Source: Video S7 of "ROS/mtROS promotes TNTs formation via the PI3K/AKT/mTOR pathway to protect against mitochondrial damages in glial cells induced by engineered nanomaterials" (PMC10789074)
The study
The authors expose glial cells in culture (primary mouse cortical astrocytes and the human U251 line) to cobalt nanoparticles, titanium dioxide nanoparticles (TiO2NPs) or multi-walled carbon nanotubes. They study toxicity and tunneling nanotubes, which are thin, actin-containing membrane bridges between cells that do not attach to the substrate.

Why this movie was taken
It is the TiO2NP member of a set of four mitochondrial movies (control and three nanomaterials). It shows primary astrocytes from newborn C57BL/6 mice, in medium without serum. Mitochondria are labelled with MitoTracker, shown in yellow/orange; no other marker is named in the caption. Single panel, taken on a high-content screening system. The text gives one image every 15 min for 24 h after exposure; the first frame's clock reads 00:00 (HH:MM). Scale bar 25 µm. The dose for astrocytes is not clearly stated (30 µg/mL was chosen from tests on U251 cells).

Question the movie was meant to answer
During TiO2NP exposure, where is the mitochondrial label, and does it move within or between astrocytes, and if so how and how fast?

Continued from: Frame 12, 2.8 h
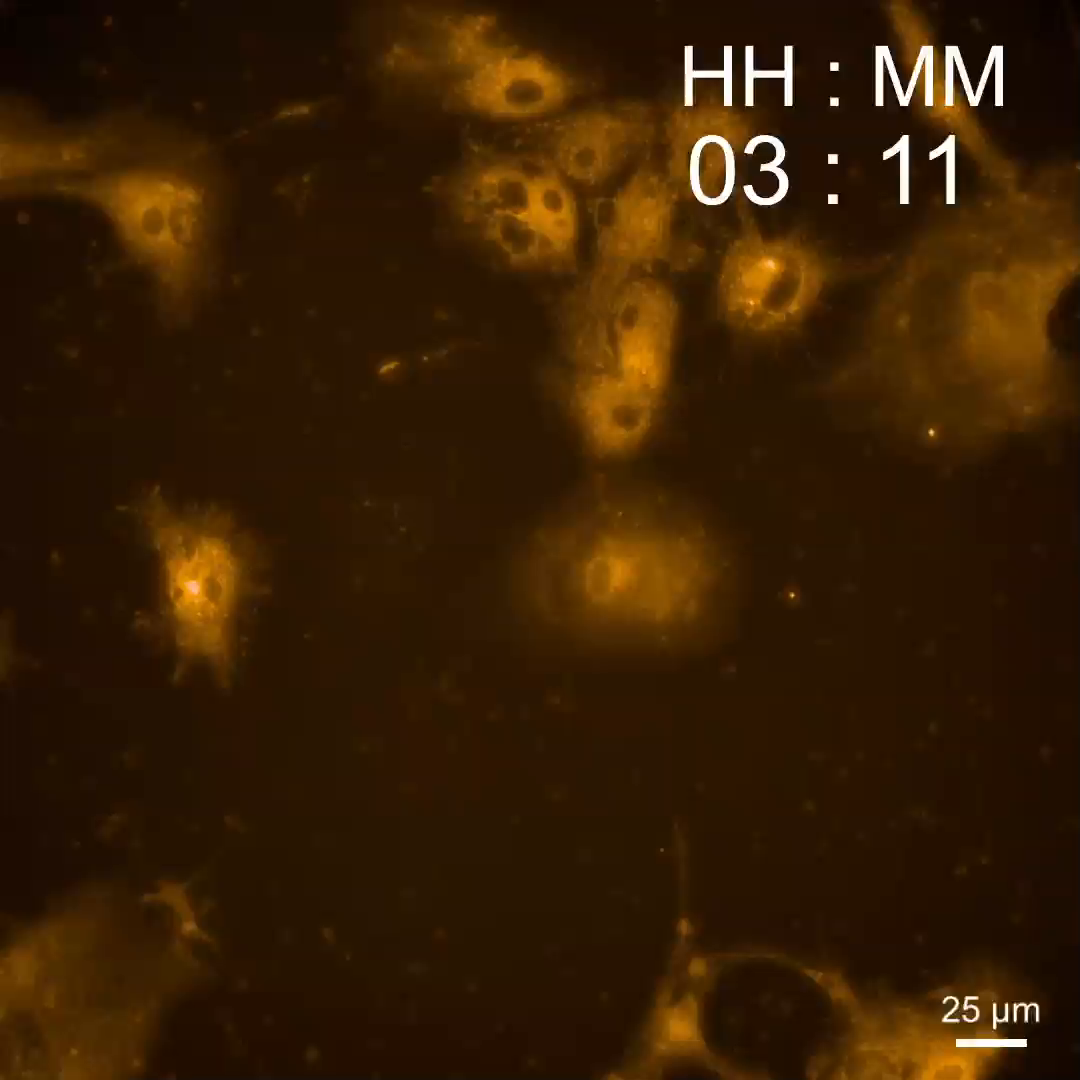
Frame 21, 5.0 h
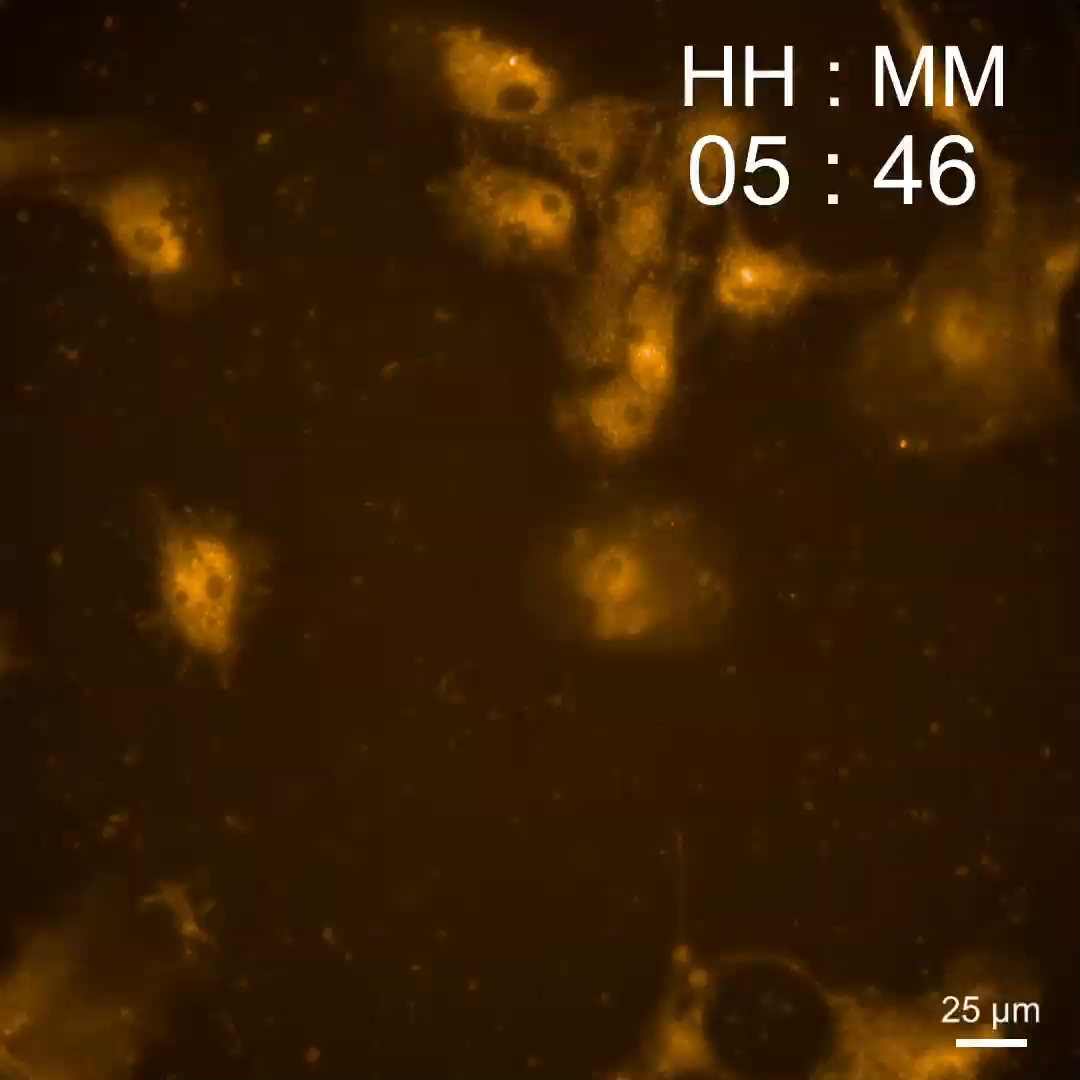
Several astrocytes have cleared most of their vacuoles. In the small cell beside the central group, the large oval breaks up from about 04:03 and is gone by 05:46, when label is compact beside the nucleus. The group's upper-left cell loses its irregular compartments, leaving one round, dark nucleus. Shrinkage, regurgitation or membrane recycling could explain this; whether the cells have recovered is not yet clear, and the fate of any particles is unseen.

The small cell's faint process has sharpened to reach about 30 µm toward the large right-hand astrocyte, along the line of their earlier contact. It looks broad and blunt, so it is probably an ordinary protrusion, and contact is unproven. The cell below the group contracts and its perinuclear label re-emerges, so the earlier fading there was not simple irreversible dye loss.

The beaded process has broken down. By about 03:45 its strand no longer visibly reaches the left-hand cell, and it then shortens from both ends into a single free spot by about 05:30, more like a detached fragment than a process reeled in by its cell. The large cell's edge spot jumped about 9 µm sideways and slightly outward within 35 minutes, then stalled; steady inward actin flow now looks unlikely. Puncta between cells become denser, which the study's untreated field does not show; settling particle agglomerates are one candidate. No transfer is visible.

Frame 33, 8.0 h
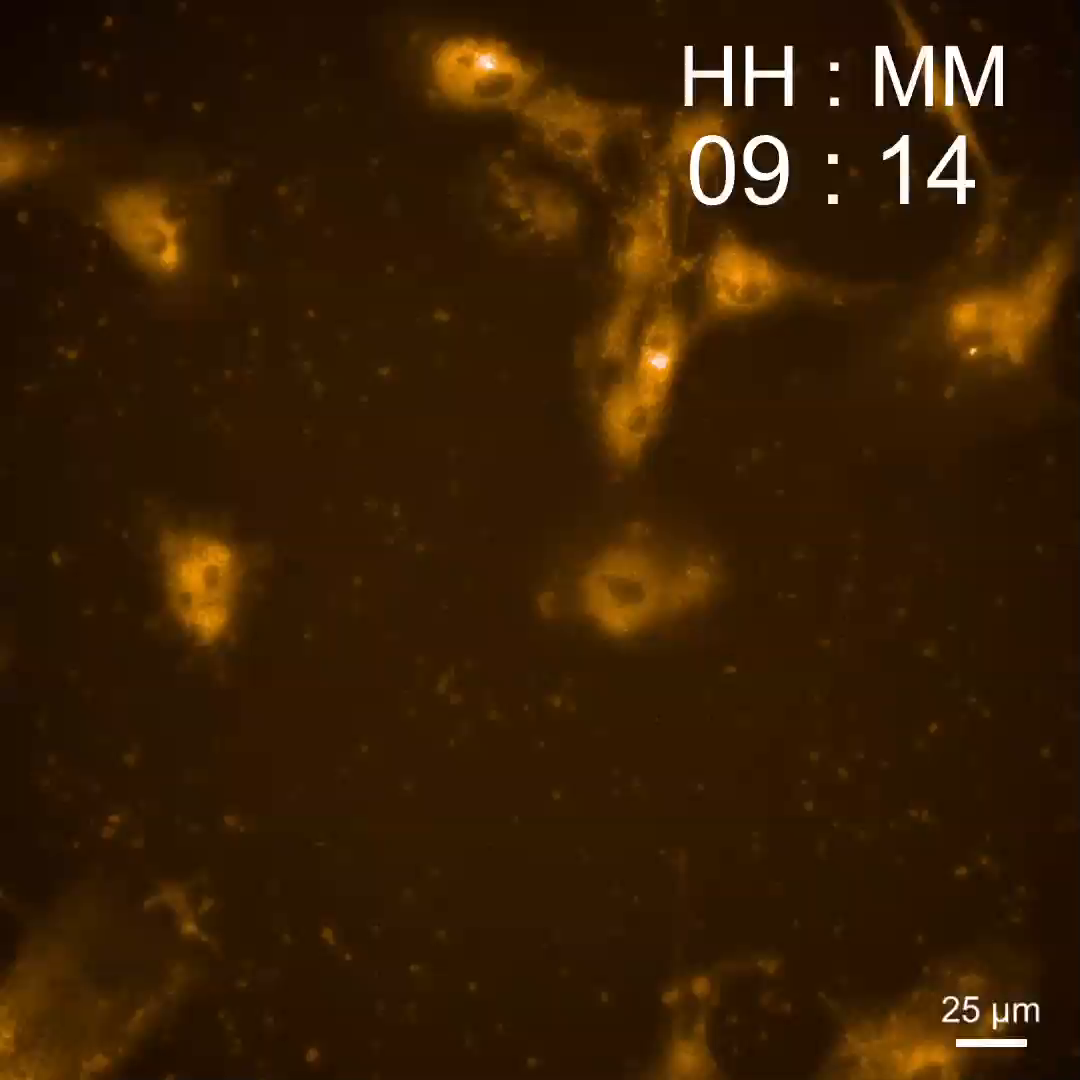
One astrocyte probably dies. The group's upper-left cell, the most vacuolated earlier, loses its cytoplasmic label abruptly, mostly between 06:04 and 06:21, while its neighbours stay bright. About three quarters of its cytoplasmic signal goes, and the nucleus, previously dark, becomes brighter than the cytoplasm around it. Dye leaving depolarised mitochondria and binding nuclear contents in a permeabilised cell would fit; without a viability marker, death is inferred. The remnant then keeps its shape. Its vacuoles had just cleared, so that clearance was not recovery. Vacuolation with later membrane failure is known from macropinosome-linked death (PMC4329815), but vacuole identity and cause are unknown here.

The large right-hand astrocyte is contracting. Its broad margin withdraws, and by 09:14 a thicker, brighter body surrounds a clear nucleus. The edge spot moves about 40 µm inward over 3.5 h, averaging 0.2 µm/min, and ends beside the perinuclear label. This sustained run, in step with the margin, revives actomyosin-driven retraction, although motor transport remains possible.

The central group narrows into slender strands, and the cell below it also compacts; thicker cytoplasm could brighten them without higher membrane potential. The labelled arch beside the lower protrusion parts around 07:30, leaving a beaded remnant. The small cell's process persists, but the large cell has pulled away from it. No mitochondrial transfer is visible.

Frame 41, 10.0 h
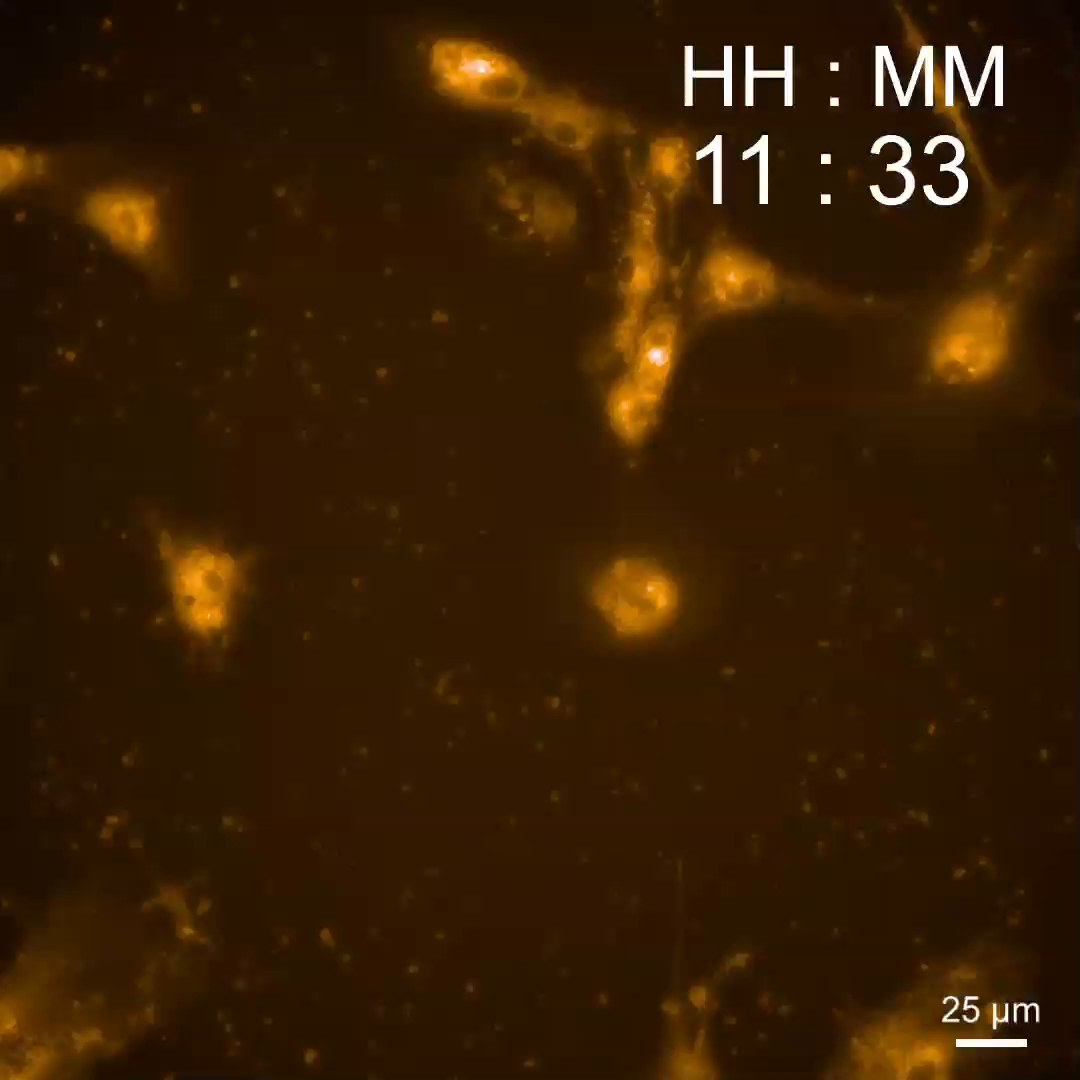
Contraction has now become overt rounding in the cell below the central group. It draws in its side arms gradually from 09:14, then between 10:58 and 11:33 goes from an angular outline to a ball about 33 µm across, roughly two-thirds of its earlier length. Actomyosin tension overcoming weakened adhesion is likely; early cell death or mitotic rounding would look similar, since neither blebbing nor chromosomes can be resolved. Its brighter label probably reflects thicker cytoplasm at least in part.

The large right-hand astrocyte likewise pulls in its broad arm and becomes an ovoid, shifting roughly 10–15 µm toward the small cell. Its edge spot travels with the body and dims, which favours passive carriage. The small cell's process now ends close to it, but contact is unproven and no mitochondrial transfer is visible.

The central strands also shorten, and the isolated left-hand astrocyte keeps thin spikes, probably retraction fibres. Astrocytes in the study's untreated field also narrow and draw out thin arms over the day, so contraction alone does not identify a TiO2NP effect; serum-free or imaging stress could drive it. The group's dim upper-left cell has not recovered: its nucleus still outshines its cytoplasm.

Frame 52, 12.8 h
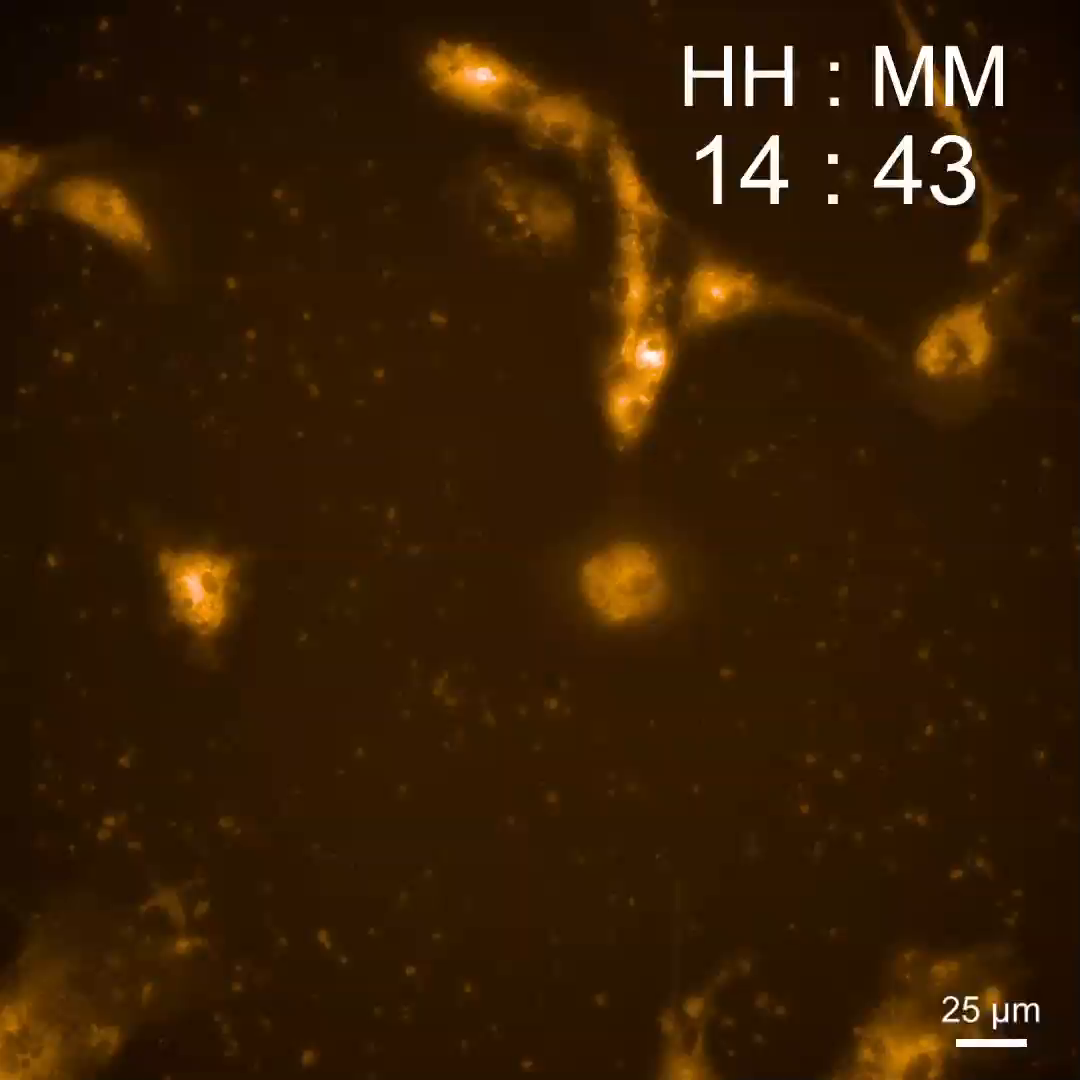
The large right-hand astrocyte passes abruptly from contraction into what looks like injury. Until 12:59 it is a full ovoid, but by 13:17 its area has shrunk by about a fifth, with clumped label around a dark hollow, and a pale, rounded skirt has appeared below it and persists. A large bleb or swollen, leaky cytoplasm would fit early death, though residual flat lamella is possible; without a viability marker, death is unproven. Its shape then barely changes. In the same step, a process from the upper edge that had reached the cell's margin parts from it and draws back into a bulb, so condensation and loss of contact coincide; the frames cannot say which came first.

The rounded cell below the central group stays single for over three hours and loses its bright spots to an even haze. That weakens the case for normal mitosis and favours loosening or dying, although lifting out of focus would also smooth the label.

Elsewhere, cells still remodel: the central strands consolidate into one cord continuous with the upper chain, and the isolated left-hand astrocyte loses its spikes while its perinuclear label brightens. The small cell's process extends closer to the large one, but its bead mainly swings sideways with it, so no mitochondrial transfer is visible.

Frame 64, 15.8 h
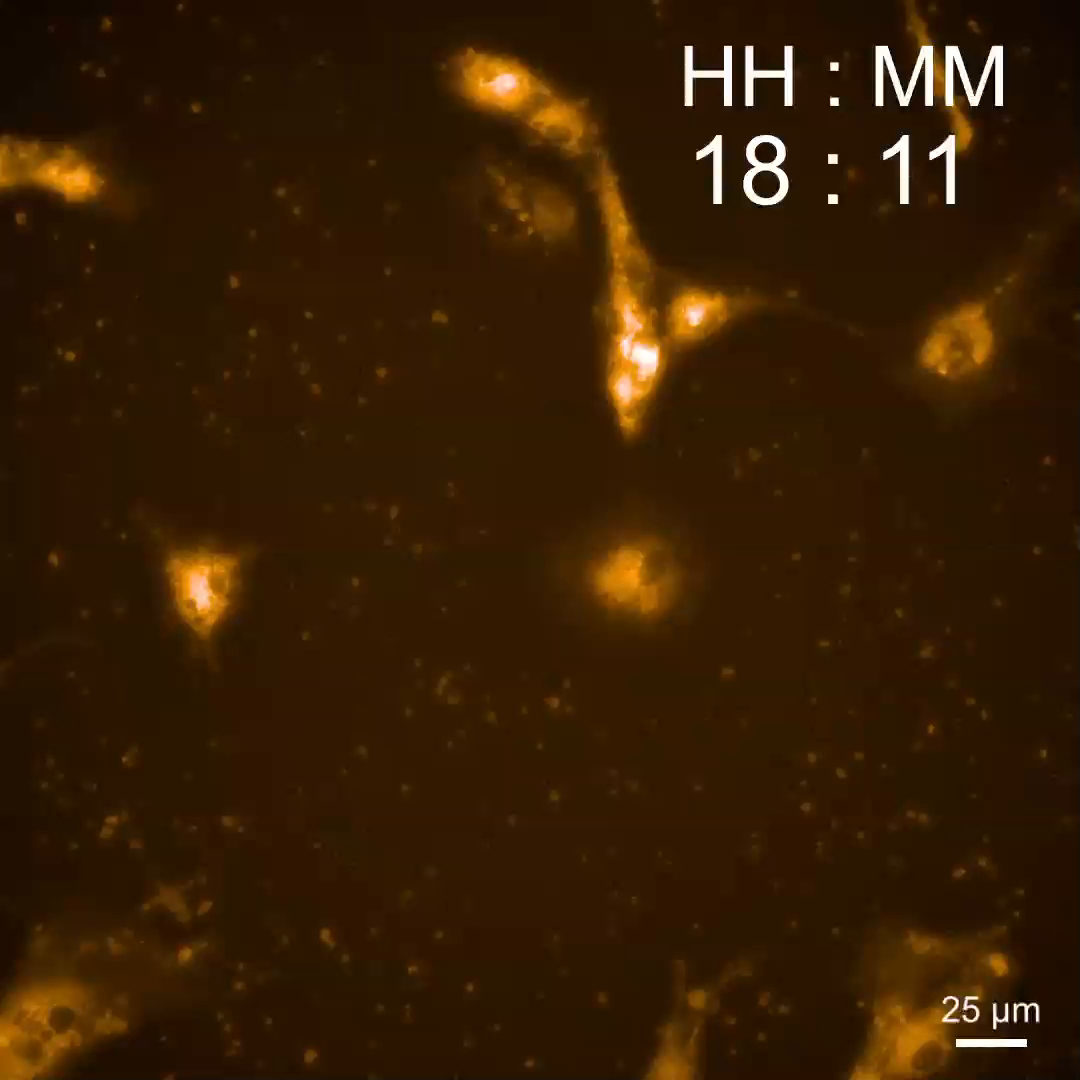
The astrocytes' processes are now withdrawing rather than building bridges. The small cell moves about 12 µm toward the central cord while its broad process thins to a faint, beaded filament. Its most visible bead moves about 14 µm closer to its own cell body over 3.5 h, roughly 0.07 µm/min and away from the large right-hand astrocyte. That fits shortening of the process better than sustained motor transport, though its identity is unknown and short runs could be missed. The two nearest beads on the strand at the large cell's far side hold their places. The bulb-tipped process from the upper edge retracts about 40 µm, fastest between 15:18 and 15:53. No transfer is visible.

A new wave of vacuolation appears in the lower-left astrocyte. As it draws in, several clear compartments enlarge within brightening cytoplasm; the largest grows from about 15:18 to roughly 8 µm by 17:02. Swollen endosomes or macropinosomes are again plausible, so vacuolation was not confined to the first hours.

The rounded cell remains single, but label gathers on one side of an emerging dark hollow, inside a wider haze. Partial respreading is possible; leakage or focus could look similar. The large astrocyte's pale skirt fades while its body stays labelled and attached, so injury has not progressed to visible disintegration. At the cord's lower end, bright clusters intensify as the cells compact, probably mitochondrial crowding plus thickness.

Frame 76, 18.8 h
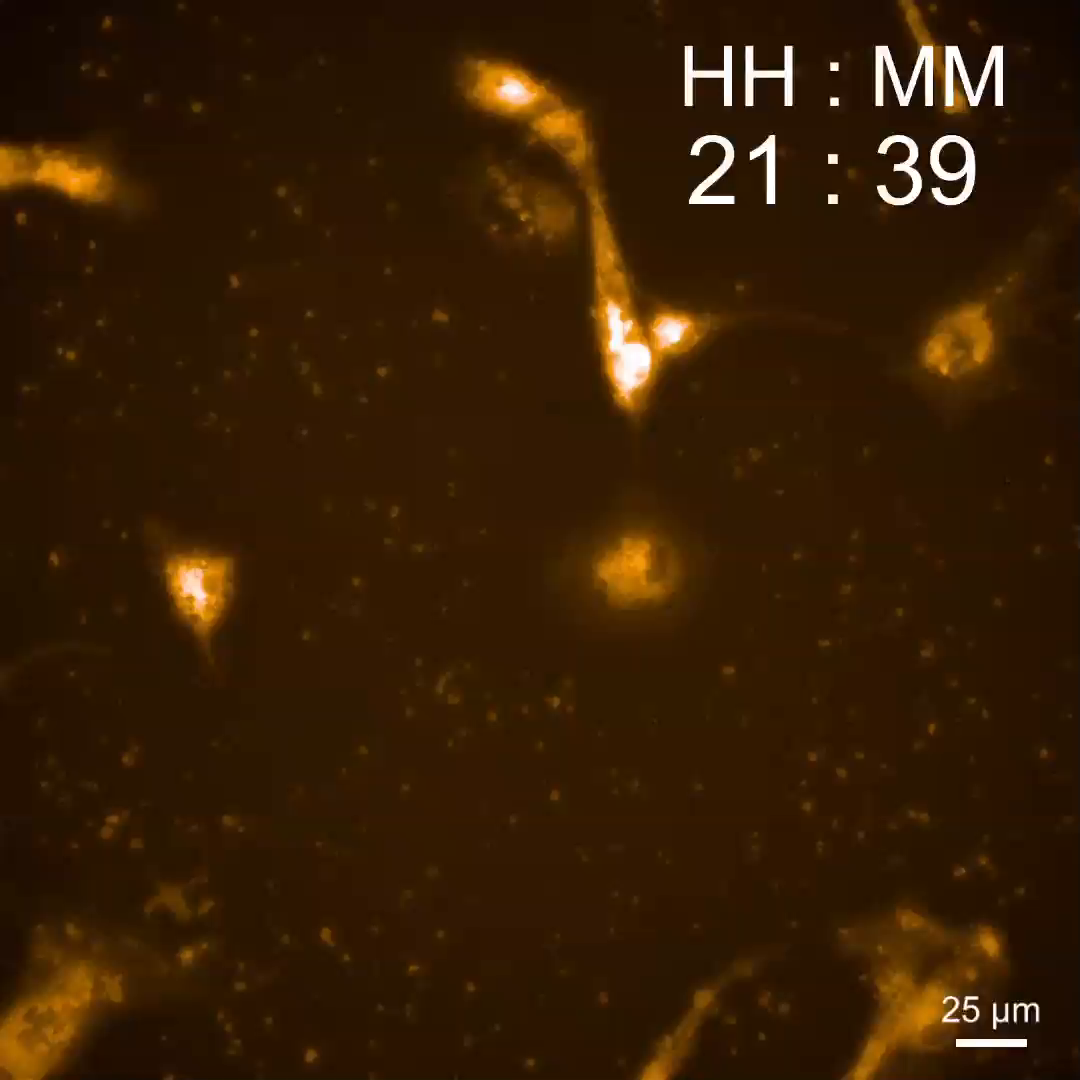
The cord's lower end continues to contract, and the mitochondrial label packs with it. Its separate clusters merge by about 20:30 into an almost continuous mass as the tip withdraws about 7 µm. Crowding and thickness probably explain the brightening; saturation hides individual mitochondria and prevents a reading of membrane potential. The small astrocyte also moves about 10 µm toward the cord, and its process pulls into a smooth, faint arc that still stops short of the large right-hand cell. The bead I followed moves inward another 19 µm or so, mostly before 20:30, then stalls clear of the visible process, so it may be external.

A very faint strand now spans part of the gap between the cord's tip and the rounded cell. It could be a retraction fibre, a remnant of the earlier neck or a nanotube, but no label visibly travels along it. The rounded cell's hollow fills in without spreading, so my respreading idea weakens. The lower-left astrocyte keeps its clear compartments as its body brightens, and the lower-edge astrocytes still reshape their arms, so motility persists.

